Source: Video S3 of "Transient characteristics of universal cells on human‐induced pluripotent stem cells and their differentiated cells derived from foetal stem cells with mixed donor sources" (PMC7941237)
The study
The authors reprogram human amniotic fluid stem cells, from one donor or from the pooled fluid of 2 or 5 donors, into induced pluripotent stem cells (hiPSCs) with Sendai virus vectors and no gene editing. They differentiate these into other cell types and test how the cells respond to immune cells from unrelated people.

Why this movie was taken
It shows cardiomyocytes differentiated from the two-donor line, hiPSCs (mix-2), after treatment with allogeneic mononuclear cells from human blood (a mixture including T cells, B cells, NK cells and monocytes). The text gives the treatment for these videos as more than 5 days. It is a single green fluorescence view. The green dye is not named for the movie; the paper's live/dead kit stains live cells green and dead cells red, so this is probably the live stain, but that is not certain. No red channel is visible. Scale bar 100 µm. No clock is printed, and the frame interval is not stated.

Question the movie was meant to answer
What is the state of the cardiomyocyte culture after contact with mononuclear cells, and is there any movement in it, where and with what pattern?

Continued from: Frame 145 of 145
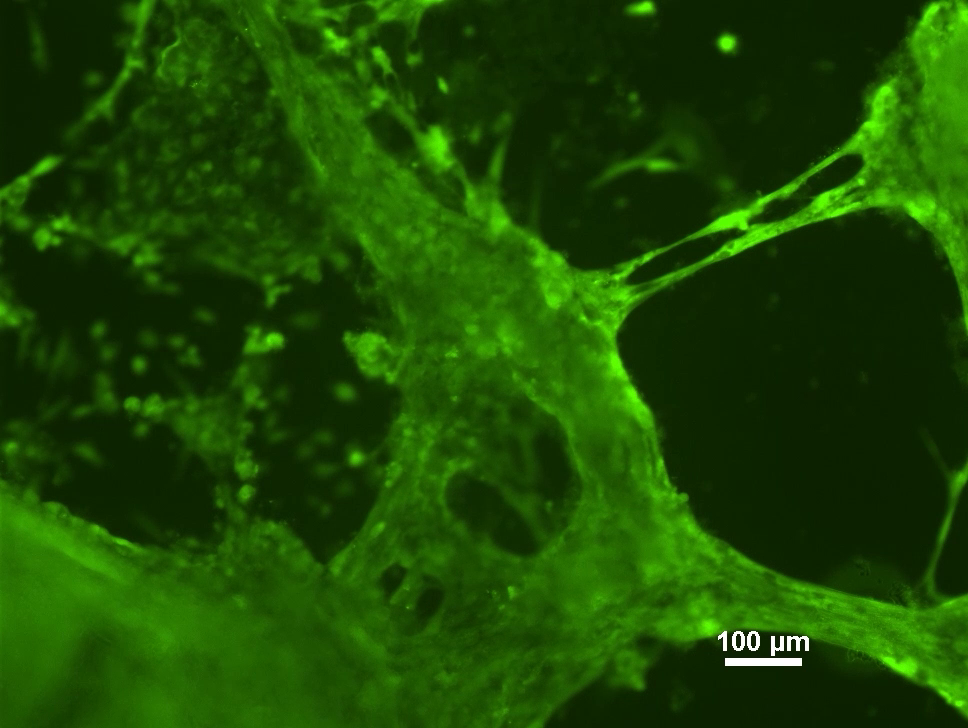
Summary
The cardiomyocytes form a continuous tissue of cords and thick masses, and thin strands tie the central cord to a neighbouring mass. The tissue contracts in five brief, nearly identical twitches. The main pull begins at frames 22, 52, 78, 108 and 135, at intervals of roughly 26–30 frames, sometimes after a faint pull one frame earlier, and peaks a frame or so later. Each time the cord's parts converge on an almost still middle: the flank around the small openings moves in by about 7 µm (up to 9 µm at the base), the strand root slides about 6 µm toward the base, and the gap-facing edge and the clump opposite each move about 3.5 µm. Most of the recoil follows within two or three frames, and the tissue returns to nearly the same resting shape. The neighbouring mass starts in the same frame but relaxes about a frame later, so both tissues probably shorten actively while stretching the strands passively by about 1%.

Pacemaker-like cells probably reach threshold, gap junctions spread the excitation, calcium release engages the sarcomeres, and calcium removal lets them relax. The movie shows only the mechanical result; the stain fades slowly and changes by only about 1% locally with the beat, so it does not act as a clear calcium signal. The strands stay intact, and no stained cell visibly bursts or detaches.

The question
The movie answers this partly. It clearly shows movement: the cord and the adjoining mass contract together, repeatedly and roughly regularly. Shortening is full near frames 23, 53, 79, 109 and 136, recoil is nearly complete by frames 27, 57, 83, 113 and 139, and rest lies between, for example at frames 45, 77 and 145. Well-separated loose cells stay put, and the sheet of small cells beside the cord moves only about half a micrometre, so this is tissue motion rather than drift.

The culture is attached, broadly stained and contractile after the treatment, which fits living cardiomyocytes if the dye is the live stain. The untreated two-donor culture in the same paper also shows recurrent twitches separated by rests, so the treated tissue keeps the same kind of behaviour. That recording uses transmitted light at an unstated frame rate, so rate and strength cannot be compared. Without a dead-cell channel or a time scale, this movie cannot give the beat rate, exclude immune killing or show tolerance.

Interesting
1. The two masses start together within a frame, yet the neighbour lets go about a frame after the cord in all five beats. Its twitch may last longer, or it may be activated slightly later. The strands could conduct excitation, or the masses could be coupled elsewhere. I am confident of the relaxation lag, not of its cause. Fast calcium or voltage imaging before and after cutting the strands would test the route.

2. The cord shortens more along its length than across it: strand root and base approach by about 12 µm over roughly 460 µm (nearly 3%), while the width narrows by about 5 µm over 350 µm (just over 1%). Cardiomyocytes may be aligned lengthwise, or the sides may be held by tension from their attachments. The pattern is fairly certain, the cause unknown. Strain mapping followed by sarcomere and collagen staining could separate these explanations.

3. Rounded stained cells lie beside the beating tissue without visibly migrating. They could be surviving mononuclear cells that ignore the cardiomyocytes, or detached cells from the culture. Their identity is unknown, and the recording may be too short to show migration. CD45 and troponin staining, with a dead-cell dye and hours of imaging, would distinguish them.

